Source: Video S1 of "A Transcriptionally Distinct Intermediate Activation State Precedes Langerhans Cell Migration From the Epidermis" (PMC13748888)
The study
The authors combine single-cell RNA sequencing with intravital imaging in mice to follow how Langerhans cells, the antigen-presenting cells of the epidermis, respond to chemical or physical skin damage.

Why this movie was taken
It is part of the basic description of Langerhans cells in stimulated skin. The ear of a living, anaesthetised mouse was treated with a croton oil/acetone/olive oil mixture (by the methods, 10 min, repeated 24 h later) and imaged 48 h after treatment. Green is GFP driven by the Cd207 (Langerin) promoter, which marks Langerhans cells. Single panel, two-photon microscopy; the methods give z-stacks in 2 µm steps to depths up to 80 µm. The frames are probably stack projections and, judging by the scale bar, tiled fields; neither is stated for this movie. The recording lasts 8 h in 67 frames; the frame interval is not stated (about 7 min if evenly spaced) and no clock is printed. Scale bar 50 µm. No untreated control is shown.

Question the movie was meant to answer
How are Langerhans cells arranged in the epidermis after this treatment, and what, if anything, do they do over several hours?

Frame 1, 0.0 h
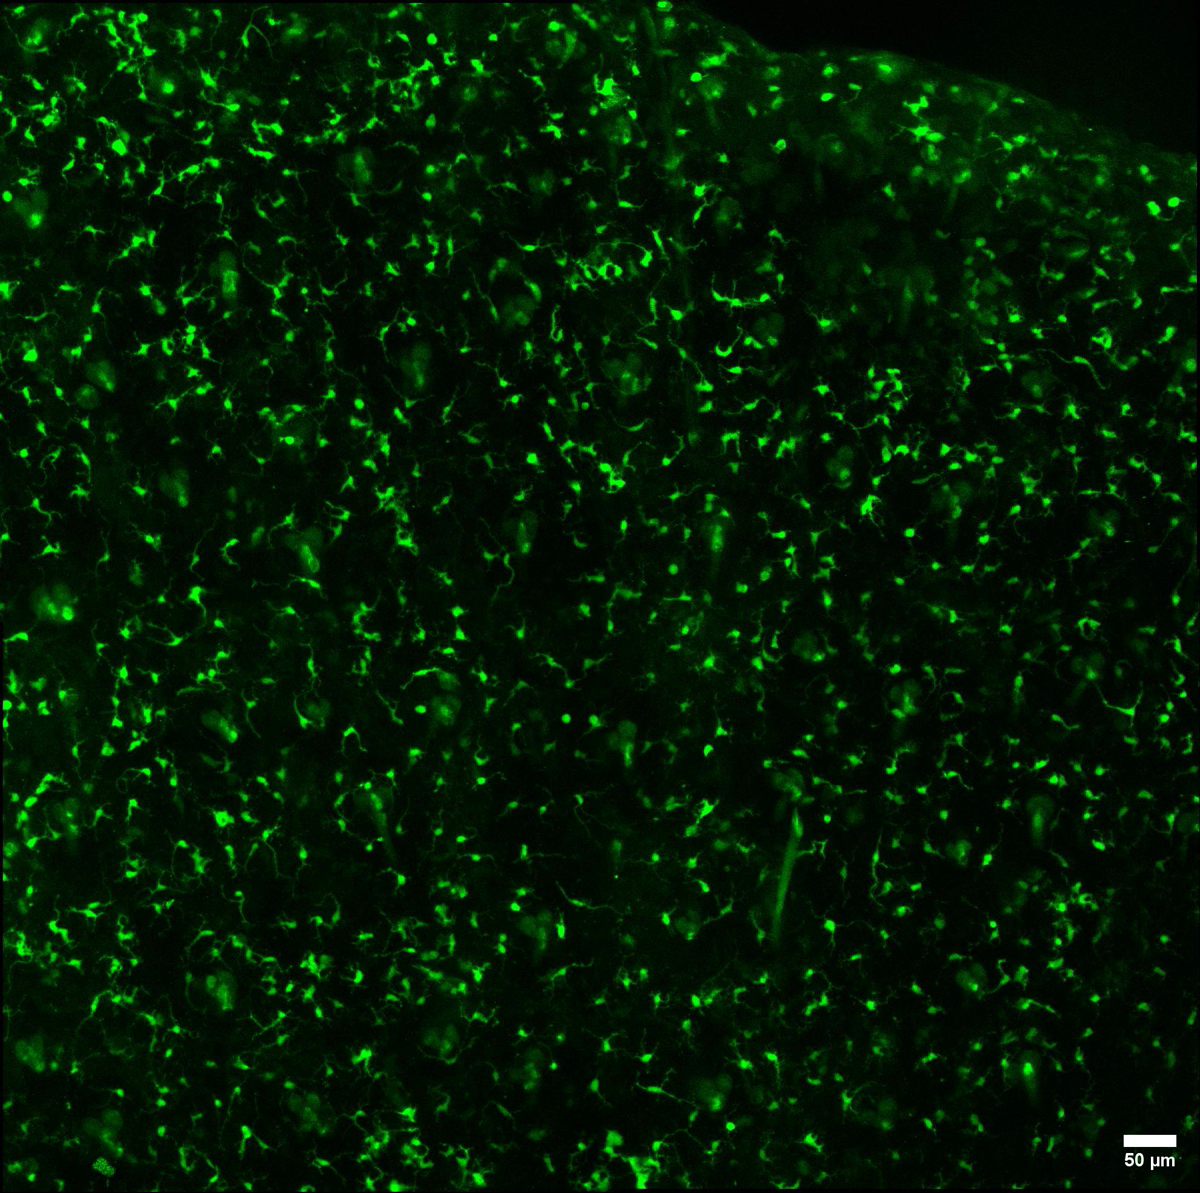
Langerhans cells form a network of antigen-presenting cells among the keratinocytes of the ear epidermis. At rest, as known from other work, they stay largely in place and sample their surroundings through dendrites; irritation can make them retract or remodel these, move, and leave through the dermis for draining lymph nodes. Croton oil contains phorbol esters that inflame skin without a specific antigen, so the movie asks what this network looks like 48 h after irritation and whether its cells hold position or migrate.

The epidermis still holds a dense Langerin-GFP population, many hundreds of cells across roughly a millimetre, so the treatment has not emptied it. The network is uneven in shape and spacing: many cells carry branched dendrites, some extend one or two long, thin processes, and others are compact or rounded with few visible arms. Some crowd into clusters, a few curving in arcs, probably around hair follicles, whose dim lobed glands and shafts are likely autofluorescent.

One patch near the ear margin has few bright cells, which could mean local loss or tissue curving out of the imaged depth. Rounding may reflect activation, stress or dendrites pointing along the depth axis. Without an untreated control, I cannot attribute these features to croton oil, and some GFP-positive cells could be Langerin-expressing dermal dendritic cells.

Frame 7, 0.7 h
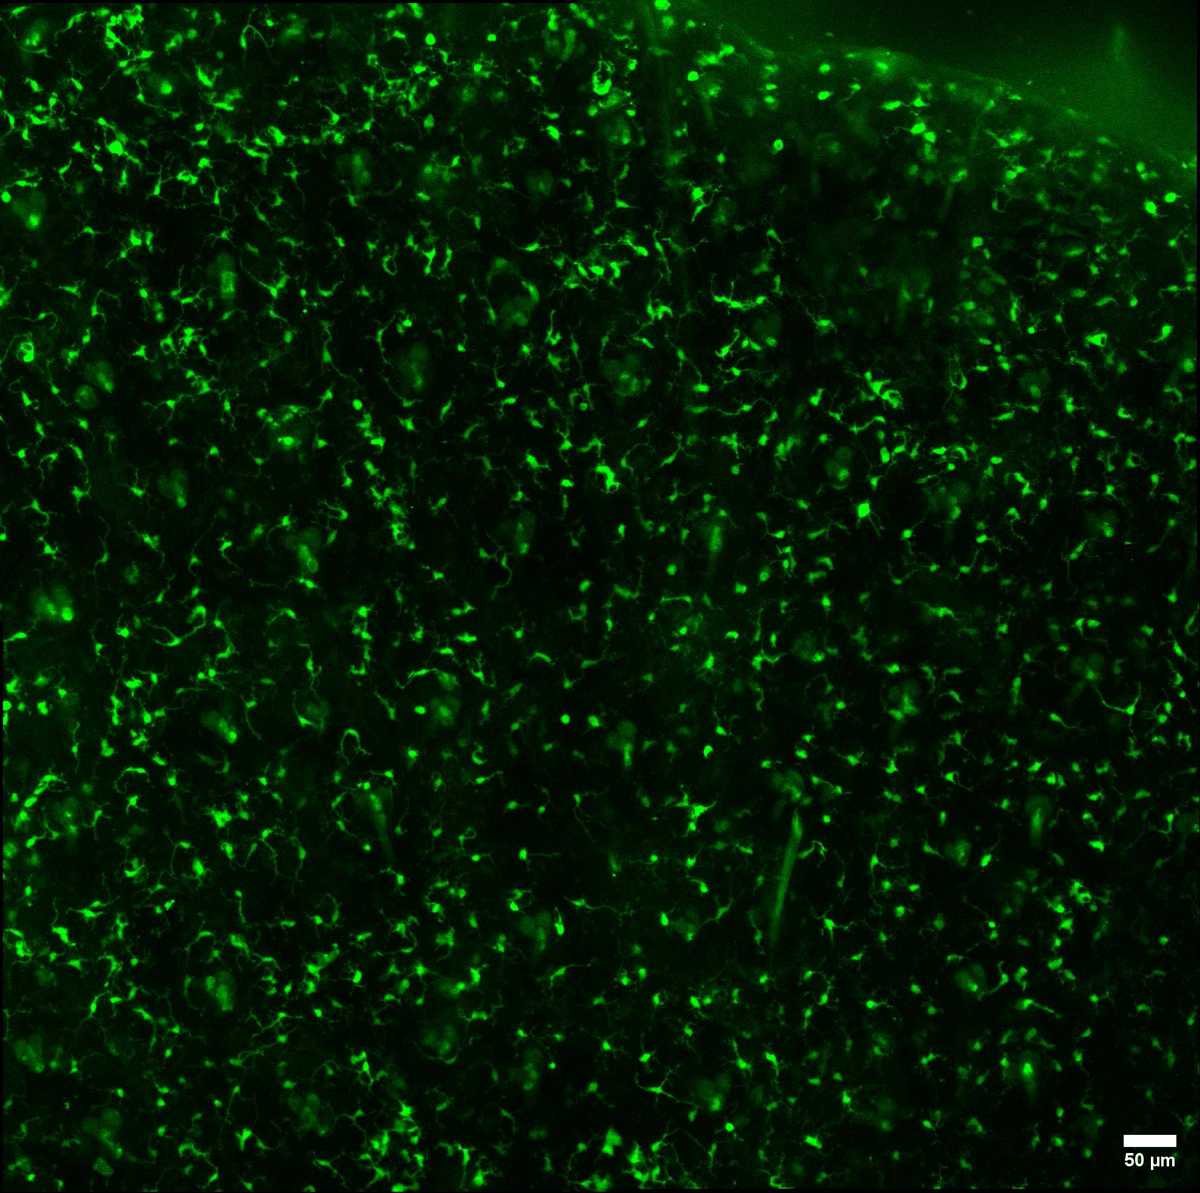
The Langerhans cells are remodelling locally while the network as a whole holds its position. Relative to the fixed hair follicles, most cell bodies are where they were about 40 minutes ago, and I see no collective movement toward or away from follicles or the ear margin. Many cells have changed their arms instead. Below the sparse patch, a loose cluster of small bodies and processes draws into a tighter group with thick, radiating arms, and a branched neighbour just below it becomes more compact.

A few cells now curve into rings around a dark centre, including one near the upper margin that began as a branched mass. They may be wrapping a keratinocyte or engulfing debris, but no second marker shows what lies inside.

Such reshaping probably reflects actin-driven extension and retraction. The sparse patch has not refilled. Apparent changes right at the margin are less reliable, since focus and background shift there.

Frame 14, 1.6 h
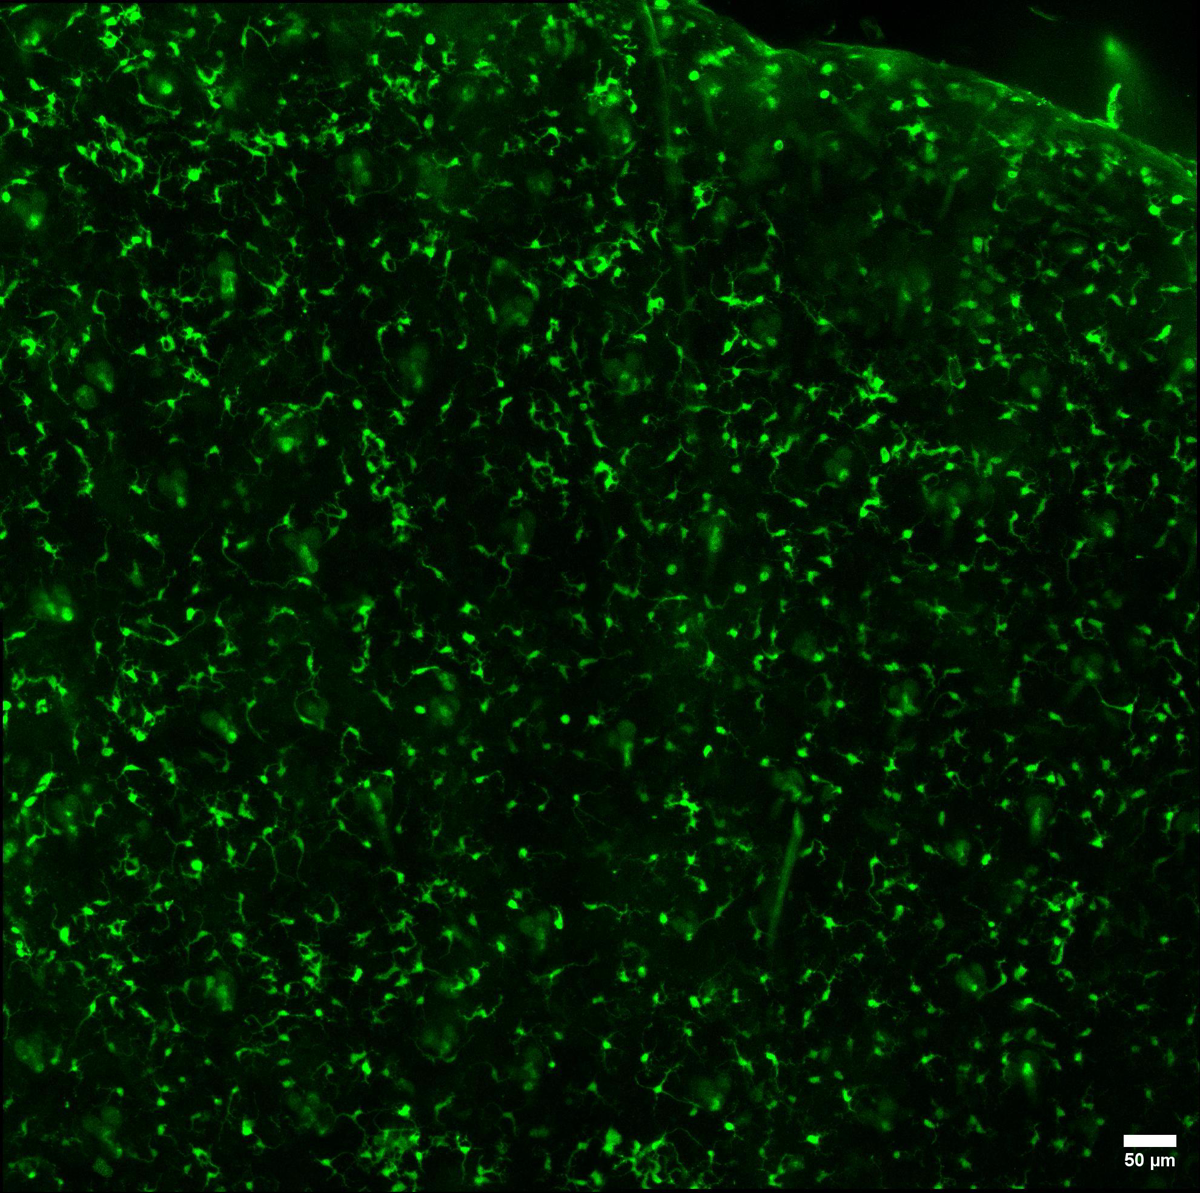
The Langerhans cells keep reshaping, and the reshaping now looks reversible. The neighbour below the sparse patch that had drawn in its arms stays compact until about 1.0 h, then lengthens and by now sends out forked processes from nearly the same spot. The cluster above it does the reverse, its thick radiating arms giving way to a tighter knot with finer extensions. Compactness in this tissue is therefore not necessarily a step toward departure or death; a cell can retract and re-extend within about an hour, probably by local actin assembly and disassembly.

The ring near the upper margin has opened back into an irregular branched mass. That suits a transient wrapping of something nearby, though dendrites overlapping in projection would look similar.

Most bodies hold position relative to the follicles, about half of them within 2 µm of where they began, and some rounded cells scarcely change. A few do crawl. One short-armed cell at the margin side of the sparse patch has moved about 27 µm into it since 0.0 h, so the patch can be entered, although it stays poorly filled. The brighter ear margin reflects a focus or background shift, not recruitment.

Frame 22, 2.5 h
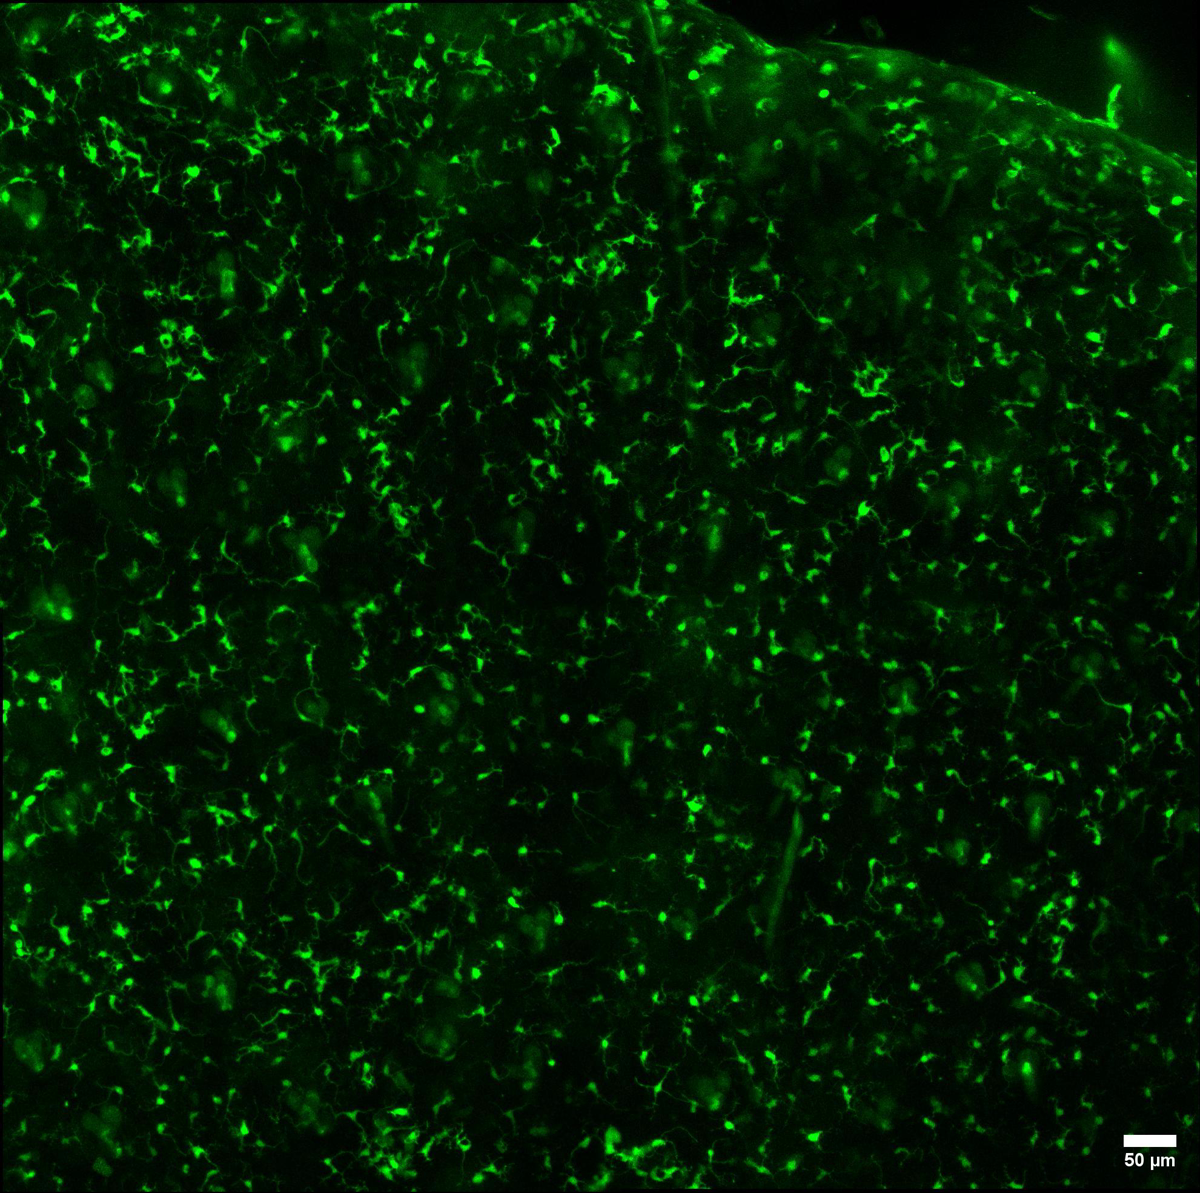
The Langerhans cells continue to rework their contacts, mostly without leaving their places, and a multicellular group now reshapes too. A chain of cells between follicles, whose looped processes had formed an almost continuous strand, keeps that form until about 2.2 h, then resolves into more separate bodies with short arms at the same site. Retraction of interlocking dendrites would produce this, although projection cannot show whether the cells truly touched.

Below the sparse patch, the tight knot opens into a crown of short arms around a dark centre, while a many-armed cell farther from the ear margin draws in much of its arbor. Extension and retraction therefore run side by side, so the network is not shifting toward one activated shape.

One ring-shaped cell left of the chain persists throughout, unlike the earlier transient ring; it may enclose a neighbouring cell or debris, but its contents are unlabelled. Several rounded cells stay inert. A small minority of bodies travel: about one in seven now lies more than 10 µm from its start, without a shared direction, and the crawling cell in the sparse patch has gone roughly 35 µm inward. The patch remains largely unfilled.

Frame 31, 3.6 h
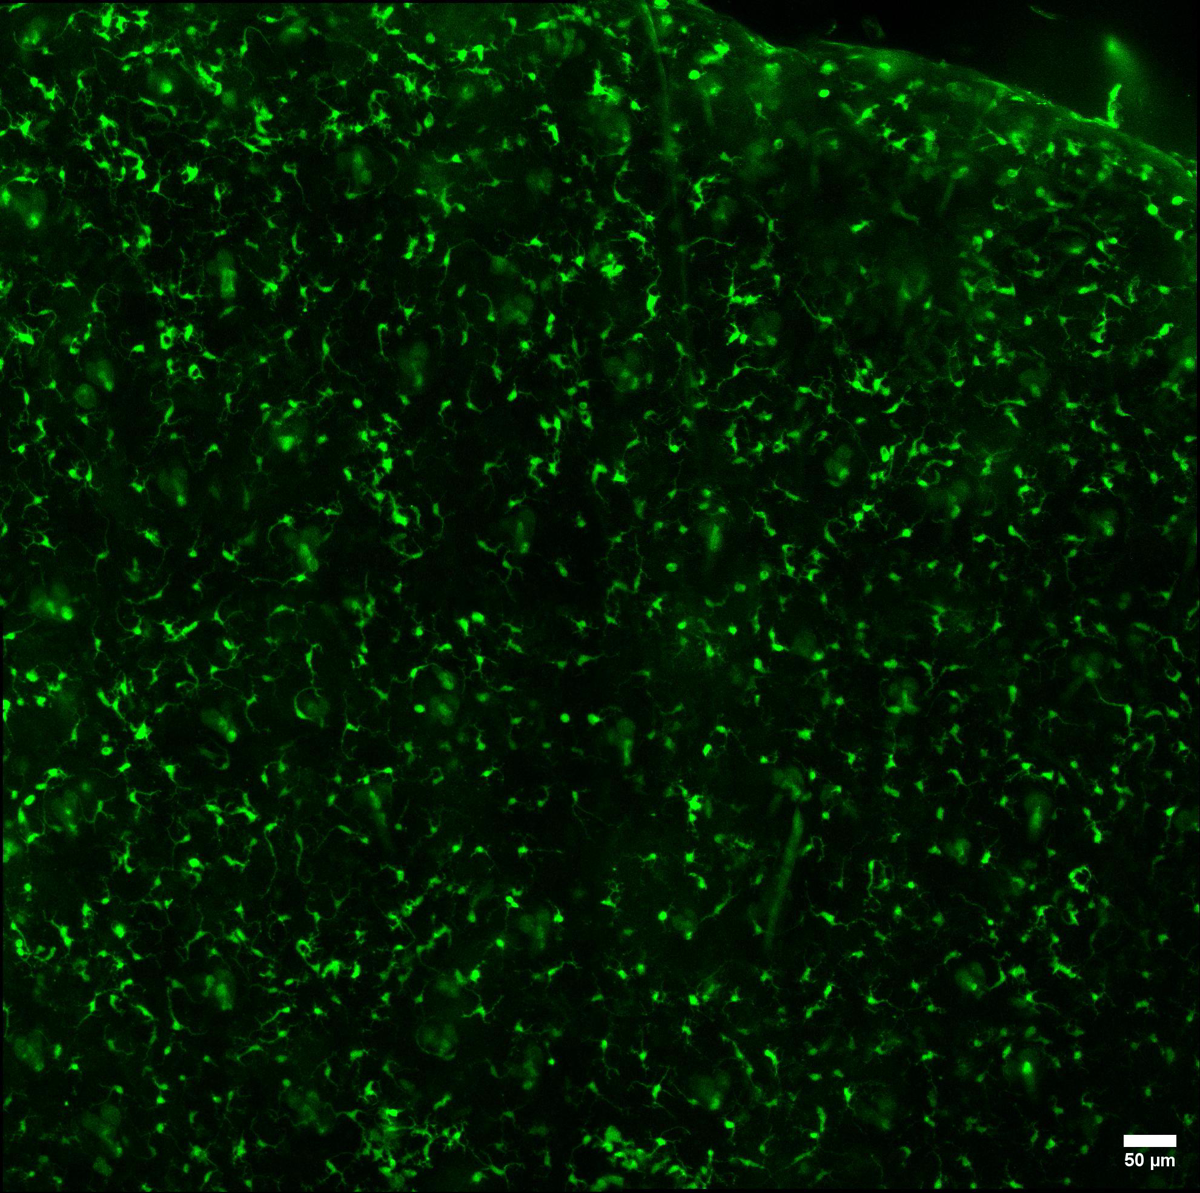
The Langerhans cells keep reshaping, mainly from fixed positions, and some of this activity recurs at the same sites. Beside the persistent ring-shaped cell left of the chain, a neighbour becomes a second, clearer ring by about 3.2 h, then looks more like an open cup. Several cells may be wrapping similar targets there, perhaps dying keratinocytes or debris, or local crowding may be bending their arms around unlabelled cells; nothing here shows uptake.

Another ring, roughly 20 µm across, closes at about 3.4 h near the elongated cluster on the far side of the large hair shaft. Elsewhere, a spread group between follicles below the upper margin contracts into a dense, short-armed knot between about 2.9 and 3.2 h and stays that way, while the crown below the sparse patch shrinks and breaks into smaller bodies.

Most bodies still hold their places relative to the follicles, with half within about 3 µm of their start, and I see no wave of departure. Roughly 3% have now crawled more than 20 µm, including the cell in the sparse patch, nearly 50 µm from where it began on the margin side. Irritated Langerhans cells here are motile mainly in their dendrites, but the bodies of some also move.

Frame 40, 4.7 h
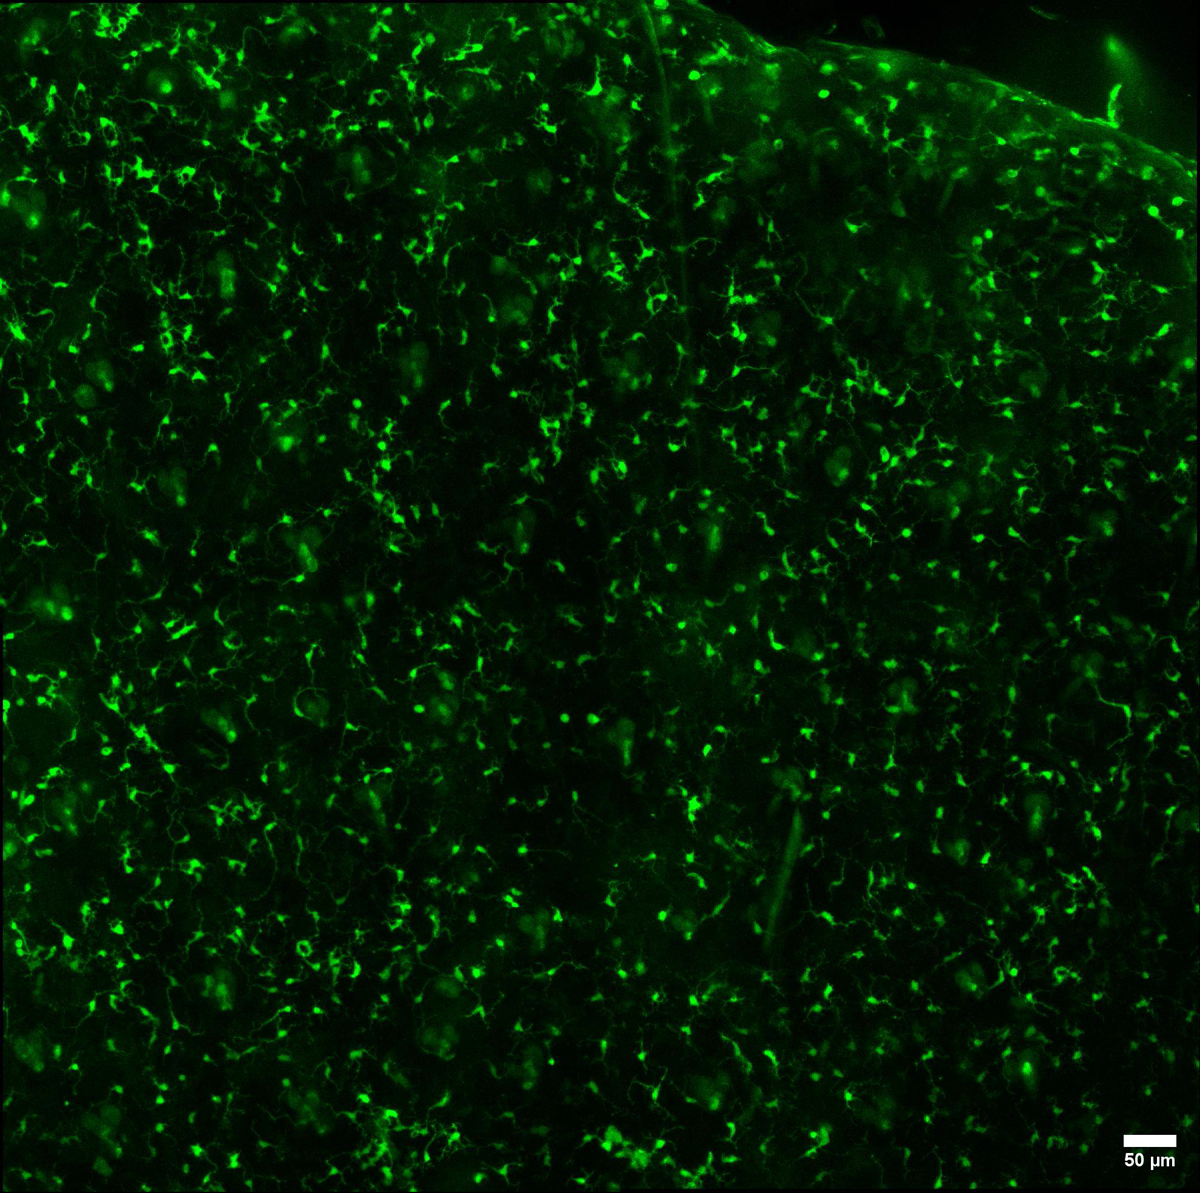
The Langerhans cells continue to open and rebuild their contacts, and their ring-like shapes have very different lifetimes. The ring on the far side of the large hair shaft opens at about 4.1 h, some 40 minutes after it closed, and is an irregular branched mass by 4.7 h. The ring left of the chain, in contrast, has kept its dark centre for about four hours, and one in the cluster near a lower-left follicle, already closed by 3.6 h, remains closed. Some cells may briefly wrap a neighbouring keratinocyte while others enclose something lasting; overlapping dendrites remain possible and no uptake can be seen.

A dense knot beside the long thin hair loosens from about 4.0 h into cells with distinct arms, so compaction is reversible in groups as well as single cells. The crown region below the sparse patch spreads into a looser, finer-branched chain.

An isolated pair of compact cells near the centre does not move. One is smooth and armless throughout and may be quiescent, stressed or dying; the other keeps a curled arm toward the adjacent follicle, reduced from the fuller arbor it carried at 0.0 h.

The sparse patch stays poorly filled. A cell below it now reaches more than 60 µm into the gap with one thin arm, while the cell that crawled in from the margin side has paused. I see no general loss of cells.

